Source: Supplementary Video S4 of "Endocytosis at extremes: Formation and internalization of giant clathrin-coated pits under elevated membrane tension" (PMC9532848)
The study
The authors use super-resolution fluorescence imaging in cultured cells and live Drosophila embryos to study how clathrin coats, the protein cages that bend the plasma membrane into endocytic vesicles, form and are taken in, and how membrane tension affects this.

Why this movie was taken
It extends the cell-culture work to a living tissue under mechanical load, the lateral epidermis of late embryos (aged 10-12 h, about stage 14) around dorsal closure. Embryos express clathrin-mEmerald, shown in a black-orange-white scale (brighter means more clathrin signal). Imaging is TIRF-SIM, at 22°C, through the coverslip; only a thin layer near the glass is lit, so a curved coat can appear as a ring and signal can fade if a structure leaves this layer. Two panels, stacked, show two separate examples, each with a ring-shaped clathrin coat near the middle at the start. The printed clock runs from 0 to 258 s over 44 frames (about 6 s apart). Scale bar 2 µm.

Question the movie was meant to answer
How do individual clathrin coats at the epidermal surface behave over time?

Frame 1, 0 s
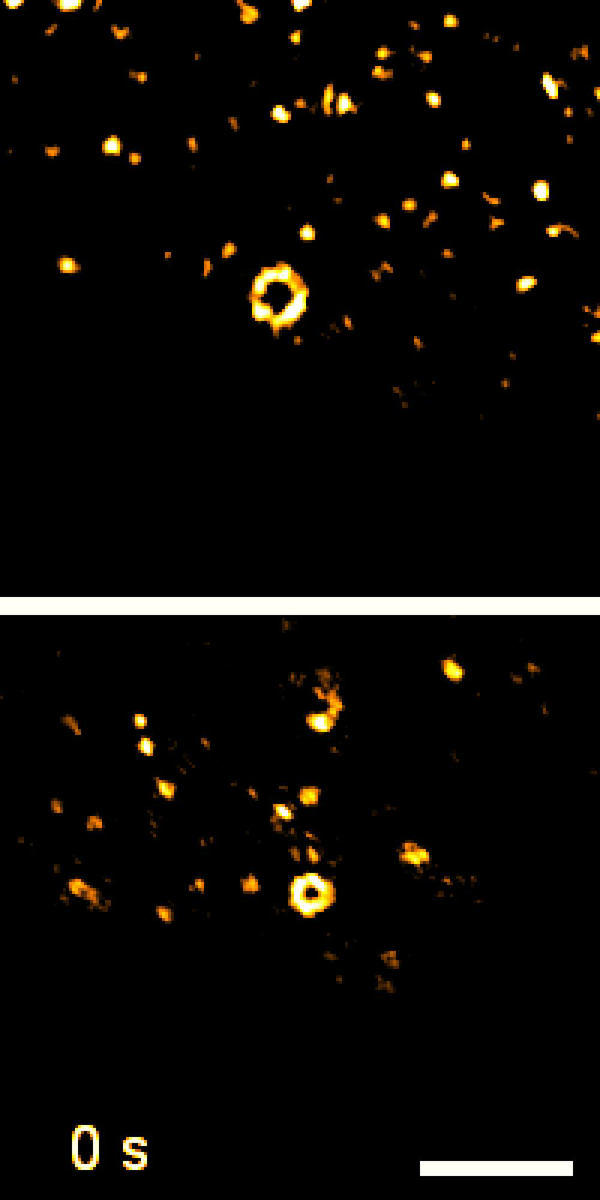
Epidermal cells take in membrane and receptors by assembling clathrin triskelia, through adaptors such as AP2, into lattices on the inner face of the plasma membrane. As a lattice curves into a pit, dynamin cuts the neck, and uncoating by Hsc70 and auxilin returns the triskelia to the cytosol. Bending costs more energy when the membrane is taut, and around dorsal closure the lateral epidermis is being stretched. Clathrin-mEmerald reports where coats sit near the glass, so following single coats will test whether they grow, bud, break up or persist under this load.

At the start, both fields contain two classes of clathrin structure. Most are scattered puncta about 0.2 µm across or less and of varied brightness, consistent with ordinary pits at different stages, though some may be clathrin on endosomes close to the surface. Each field also holds one much larger assembly with a clathrin-poor centre, roughly 0.8 µm across in the upper example and 0.6 µm in the lower. Clathrin is unevenly distributed around the upper ring, so that coat may be a patchwork. These rings are several times wider than a classical 0.1–0.2 µm pit. They could be large domed coats whose crowns rise out of the lit layer, or flat plaques lacking clathrin in the middle; a single frame cannot separate these.

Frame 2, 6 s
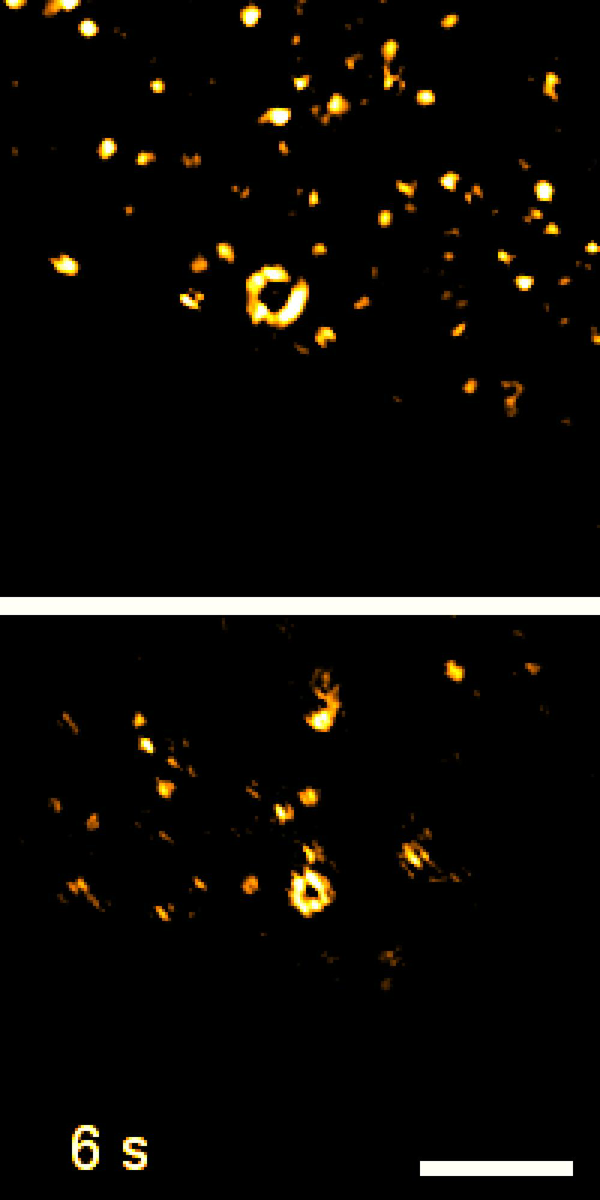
Both large coats outlast this 6 s step in place and at about the same size, so neither is a passing carrier; each is probably held at the plasma membrane by adaptors across its lattice. The upper coat's clathrin remains patchy, and its weak arc on one side has now thinned to a narrow gap. That could be local loss of triskelia or a segment lifting out of the lit layer, but one frame is too little to call it breakup. The lower rim looks less even, but nearby puncta are streaked the same way, so movement during image capture is a likelier cause than lattice remodelling.

Around the upper coat, many brighter puncta hold their positions, as membrane-attached pits should, while numerous dim ones appear, vanish or shift. Pits in other cells usually take tens of seconds to mature, so these dim signals are probably mobile clathrin-bearing endosomes or abortive assemblies. A crescent-shaped punctum brightens just outside the upper ring; nothing shows that it came from the ring.

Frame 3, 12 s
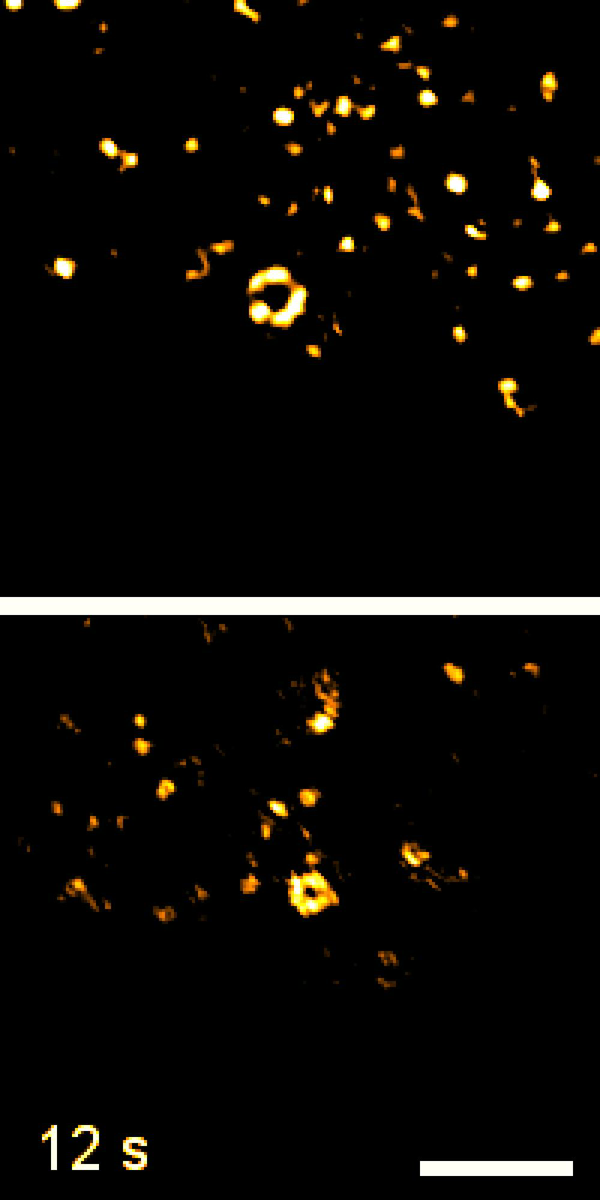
The upper coat keeps its footprint while the clathrin around its rim redistributes. The gap seen at 6 s is now bridged by weak signal, so a clean break there is not established, although that stretch stays thin. Meanwhile the dim flank on the opposite side has opened, and clathrin beside it stands out as a compact, round patch about 0.25 µm across, close to the size of an ordinary pit. One possibility is that a lattice segment is curving into its own bud at the coat's edge, but triskelia exchange, or part of the rim tilting out of the lit layer, could look the same. The patch has not left the coat.

The lower coat stays closed, and its centre is rounder, which fits the earlier suspicion that motion distorted its rim. The crescent beside the upper coat is gone from its place. A punctum now lies slightly farther out, either the same structure moved or a dim neighbour that brightened, so the crescent was probably not a stable pit.

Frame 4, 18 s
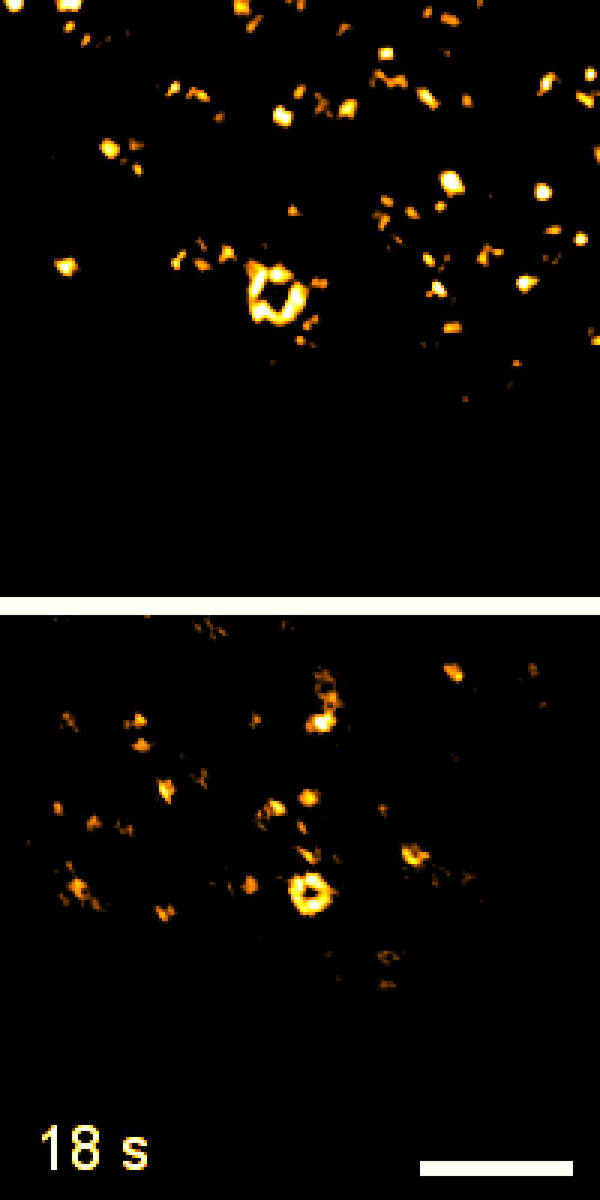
The upper coat has closed the flank that opened at 12 s, and the compact patch beside it now runs smoothly into the neighbouring rim. That patch therefore did not leave as a separate bud, which weakens the budding idea. The stretch that gapped at 6 s and was only thinly bridged at 12 s is a notch again, so the rim is not continuous: one flank refilled while the other stays sparse. With the outline unchanged, clathrin seems to be redistributing within one persistent assembly, by triskelia exchange or by small tilts of the rim; with 6 s between frames, flicker could contribute too. A dim extension now projects from one corner. It could be added lattice or a neighbouring carrier lying against the coat, and needs to persist before it means growth.

The lower coat is a smooth closed ring of the same width, showing no sign of opening or shrinking.

Around the upper coat, several bright puncta stay put, but a bright, tailed one farther away has vanished within 6 s. Uncoating after scission or an endosome moving deeper would both fit, and the tail slightly favours a moving carrier.

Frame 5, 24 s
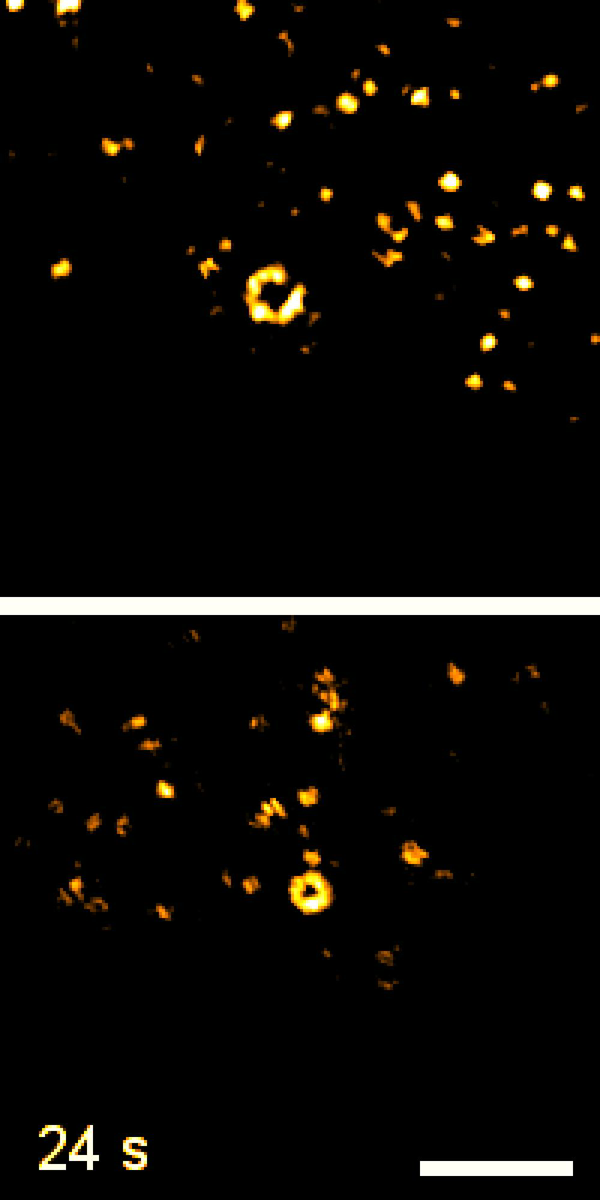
The upper coat is still rearranging within a fixed footprint. The stretch that gapped at 6 s and was notched at 18 s has opened into a distinct gap, while the compact patch on the other flank now runs smoothly into its neighbouring arc. The patch being absorbed, not released, further weakens the idea of a bud leaving the edge. The gap could be local triskelia loss or a rim segment rising out of the lit layer; the opposite gap refilled within one frame, whereas this stretch has been thin or open since 6 s, so it may be a sparse part of the lattice. The corner extension seen at 18 s has disappeared, so it was not lasting growth and may have been a passing carrier.

The lower coat remains a closed ring of unchanged width; a punctum still lies just outside it, with no sign of fusion or release.

Beyond the upper coat, several bright puncta hold their places, but others have disappeared and two bright, round ones now sit where there was little or no clathrin signal. Reaching that brightness within 6 s is fast for a pit assembling from scratch, so these are probably clathrin-bearing endosomes moving along or into the lit layer.

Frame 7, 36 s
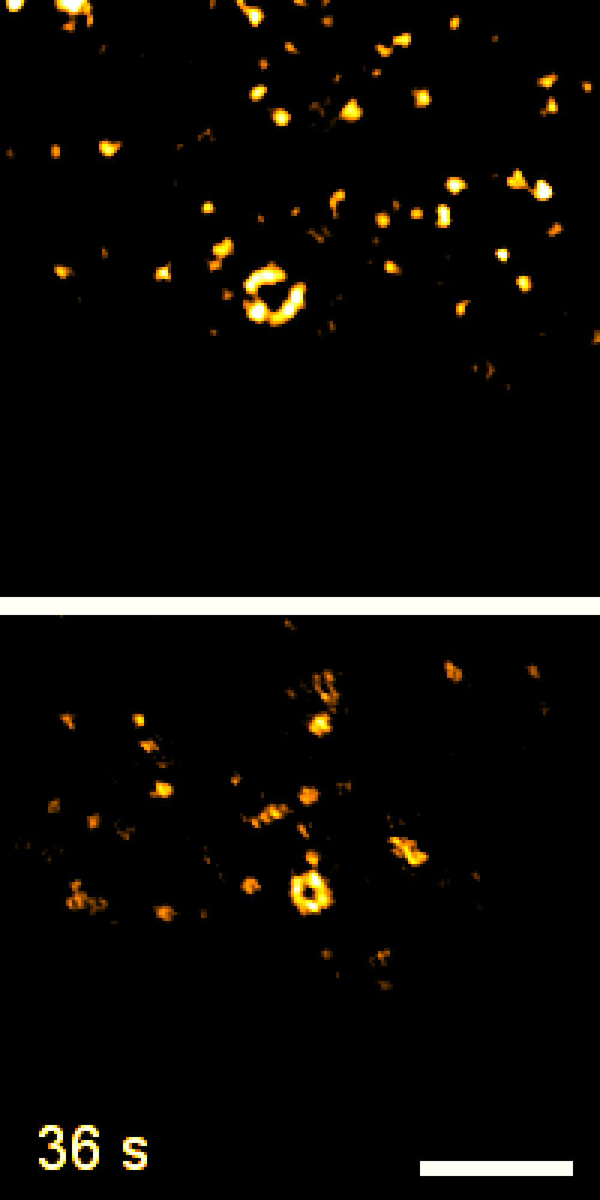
The upper coat's rim is now interrupted in two places, although the coat keeps its size and position. The gap present at 24 s stays open through 30 and 36 s, on the stretch that has been thin or open since 6 s, so brief flicker no longer explains it well. By 36 s a second gap opens on the opposite flank, where one had opened at 12 s, leaving one arc separated from a longer arc that includes the compact patch. Gaps returning to the same two flanks suggest sparse joints between lattice patches, each held by its own adaptors, but rim segments rising out of the lit layer remain possible. The arcs have not moved apart, so this is not yet breakup. A projection touching the rim at 30 s is gone 6 s later, again more like a passing carrier than growth.

The lower coat stays closed, and its neighbouring punctum persists without merging, so it is probably a separate pit or small coat.

Two bright puncta far from the upper coat at 24 s are gone by 30 s, when curved streaks appear elsewhere; both fit fast-moving endosomes.

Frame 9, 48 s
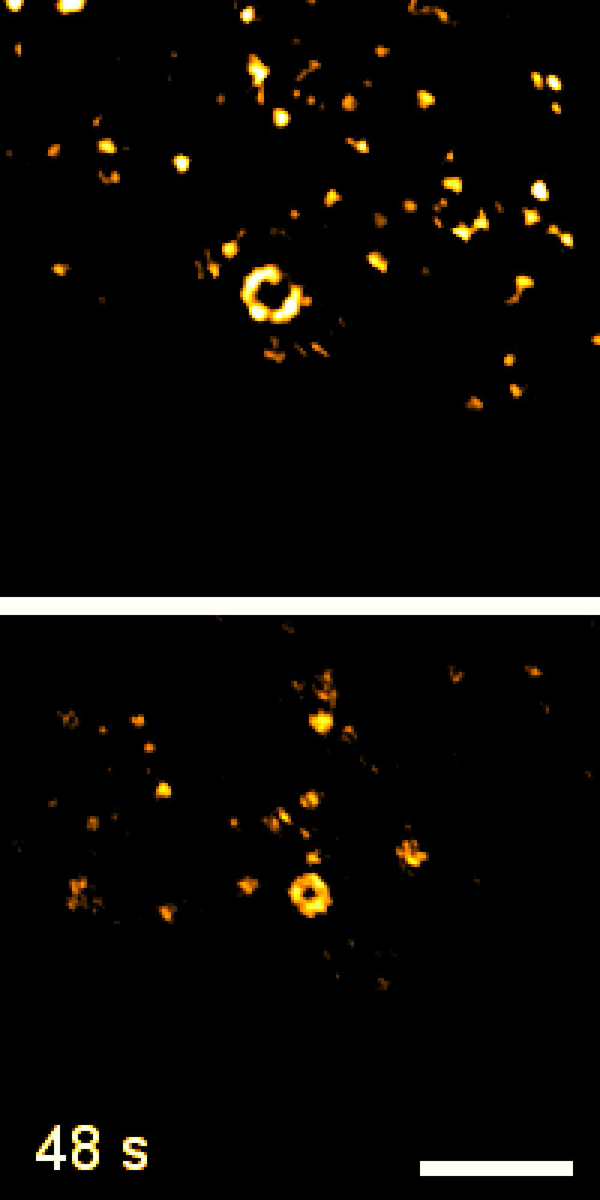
The upper coat has rejoined into one C-shaped lattice instead of splitting. The second gap, which had isolated an arc at 36 s, is refilled by 42 s and stays filled at 48 s, so my suggestion of separate patches is weakened. The opposite stretch has now been fully open since 24 s, and thin or gapped in every frame since 6 s, while the footprint barely changes. That persistence suggests a lasting sparse part of the lattice or a rim segment held out of the lit layer, whereas triskelia exchange or slight tilting could explain the brief gaps. A shallow notch beside the compact patch and a small outward bump appear only at 48 s, too recent to count as budding or growth.

The lower coat remains closed at the same width, and its neighbouring punctum stays separate. Most puncta around it also hold their places, whereas a group well away from the upper coat rearranges within 6 s, more like mobile endosomes than anchored pits.

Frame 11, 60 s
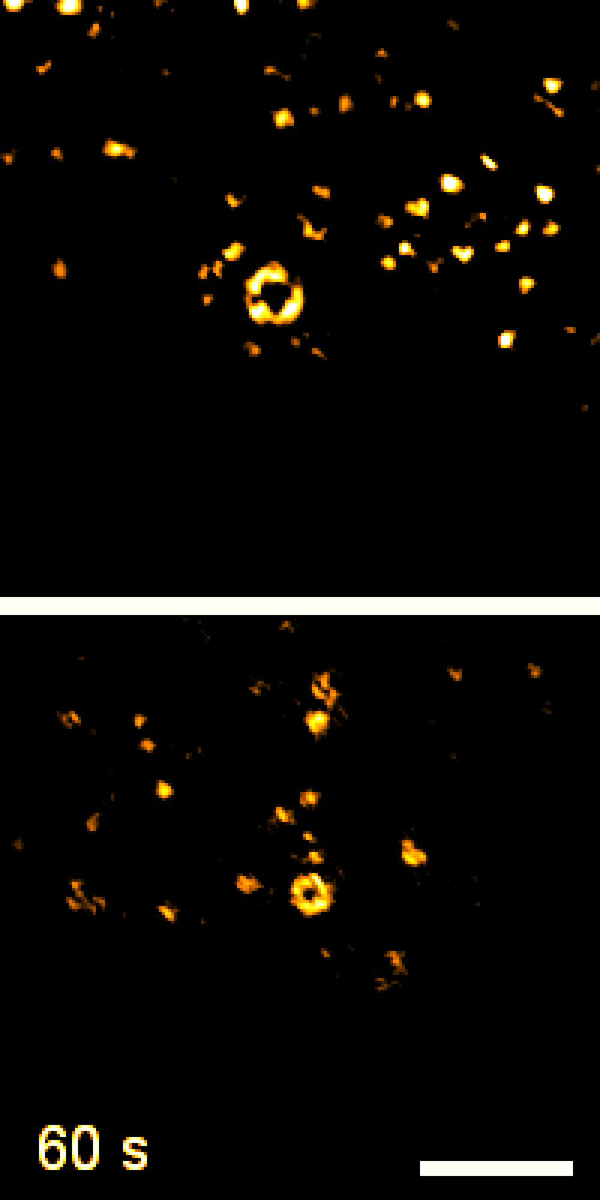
The upper coat keeps the same outline while its rim weakens again at the same two flanks. The flank that refilled by 42 s opens at 54 s beside the compact patch, where it had opened at 12 and 36 s, then is thinly bridged at 60 s. The opposite gap is still open at 54 s and carries only faint signal at 60 s, so that stretch looks persistently sparse more than lost. Triskelia exchange or slight tilting concentrated at two weak joints fits better than progressive breakup. The outward bump at 48 s is gone by 54 s, and knobs along another part of the rim at 54 s smooth out by 60 s, so neither supports budding.

The lower coat stays closed and unchanged in width, with its neighbouring punctum still separate. It has dimmed since the start only in step with the rest of its field, so bleaching explains that better than clathrin loss. Two coats outlasting a minute without shrinking suggests stalled or slow internalisation, possibly because of tension, which this movie does not measure. Away from the upper coat, bright puncta again reshuffle within 6 s, as expected of mobile endosomes.

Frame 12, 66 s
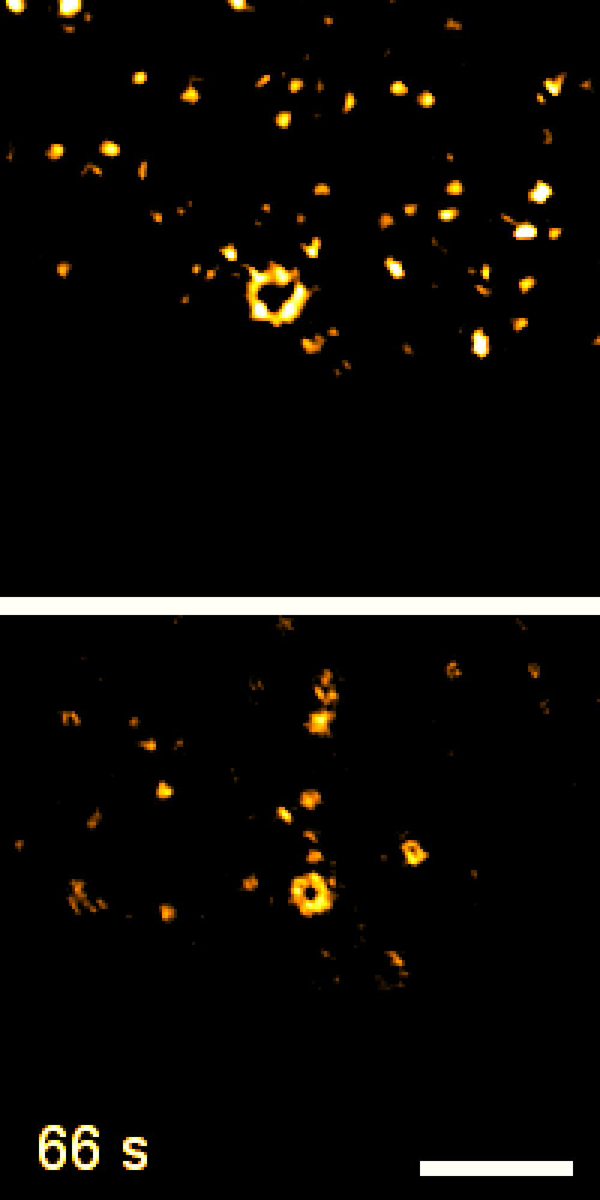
The upper coat has repaired its weak flank again: the stretch thinly bridged at 60 s is now a thick, continuous band of clathrin, and the older gap opposite carries signal, leaving the ring essentially closed at the same diameter. This supports reversible exchange of triskelia, or slight tilting of the rim, over breakup. Thin spurs now leave two corners, one pointing toward a neighbouring punctum; earlier projections vanished within a frame or two, so these are not yet evidence of growth or budding.

The lower coat is unchanged, but a separate compact punctum to one side of it shows a dim centre, forming a ring about 0.3 µm across. A similar dim centre was visible in some earlier frames, such as 6 and 48 s, and filled in between, so it may be a smaller coat that curves or is patchy; reconstruction noise could contribute.

Among the puncta beyond the upper coat, several bright ones disappear and others appear at new sites within 6 s, again probably mobile endosomes, while the large coat stays anchored among them.

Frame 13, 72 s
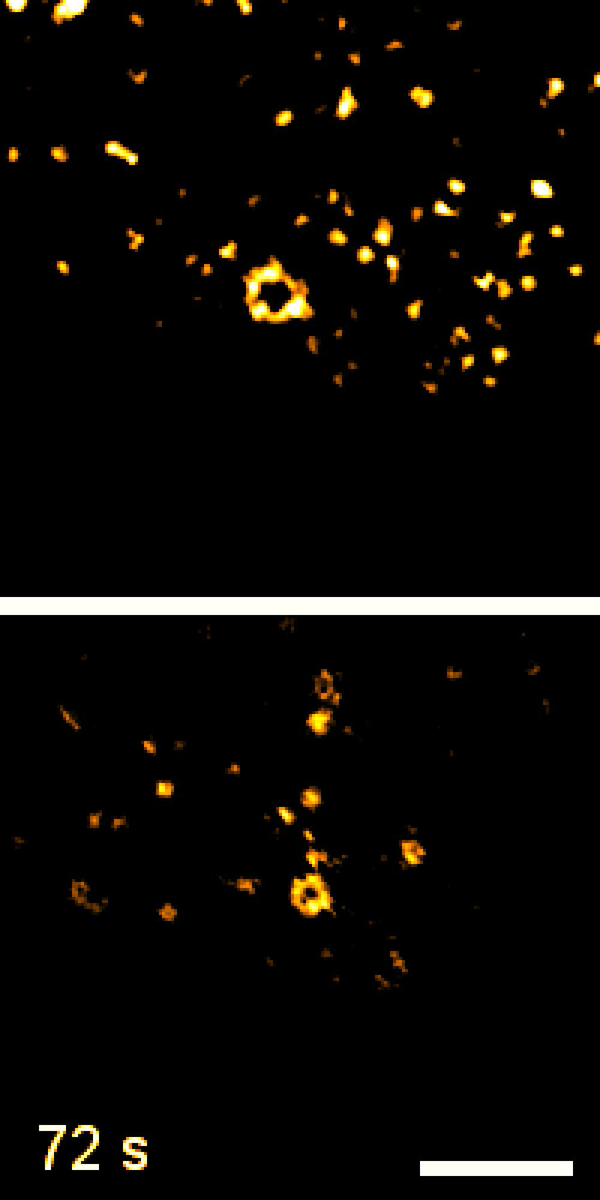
The upper coat stays closed at the same diameter while clathrin shifts around its rim. Signal has concentrated into a bright corner that juts slightly outward, and the adjoining flank has thinned without opening. Both spurs seen at 66 s are gone, so they were not growing lattice. The new corner could be locally denser lattice or a carrier pressed against the rim, and one frame cannot make it a bud.

The lower coat also persists at about the same width, its rim a little less even. The small ring beside it keeps a dim centre for a second frame, now open on one side. This makes pure noise less likely and fits a small curved or patchy coat, though other dim puncta nearby also look ring-like or broken.

Several bright puncta now occupy the area beside the upper coat, and one large elongated punctum farther off has been replaced by smaller ones. Carriers moving into the lit layer are likelier than new pits assembling within 6 s; whether the elongated one split cannot be traced.

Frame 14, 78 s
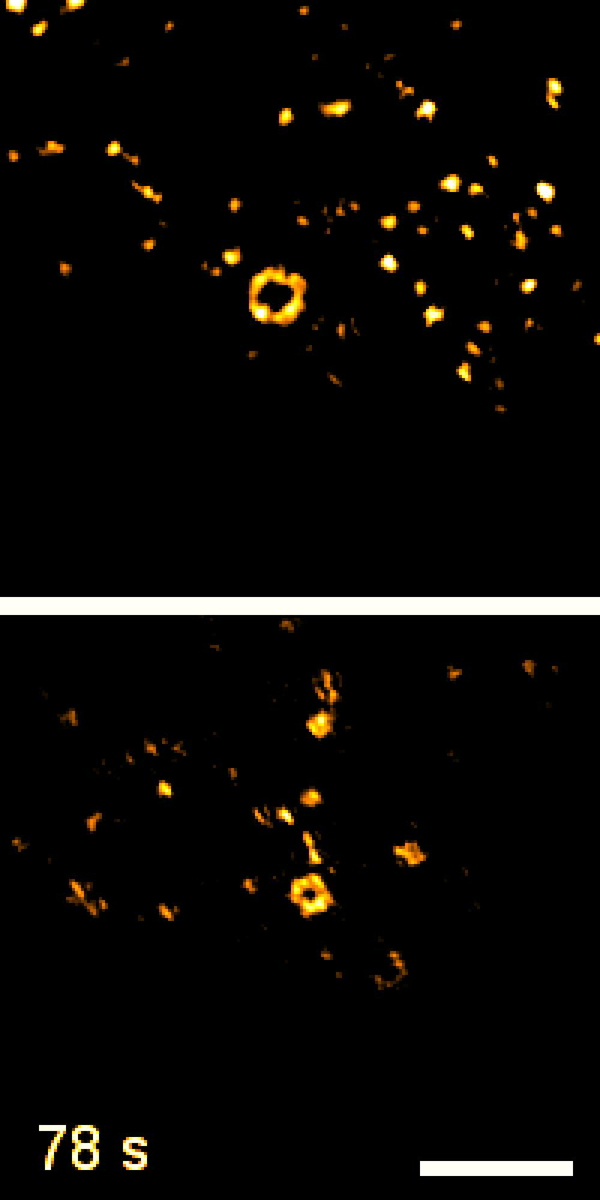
The upper coat has smoothed back into a closed ring: the bright corner that jutted out at 72 s is gone, and the thinned flank beside it carries clathrin again. No new punctum lies against that corner, so there is no sign that it was shed as a bud; it was probably a transient local density of lattice or a carrier passing against the rim. The centre looks slightly wider, but no more than the usual frame-to-frame variation. A persistent lattice with exchanging triskelia, or slight tilting, still fits best.

The lower coat stays closed at the same width. The punctum outside it has become elongated, but it has not clearly joined the ring. The smaller ring to one side has lost its clear centre and become irregular, which weakens my reading of it as a curved coat.

Near the upper coat, two bright puncta disappear within 6 s while others hold their places. Moving carriers or completed pits would both fit.

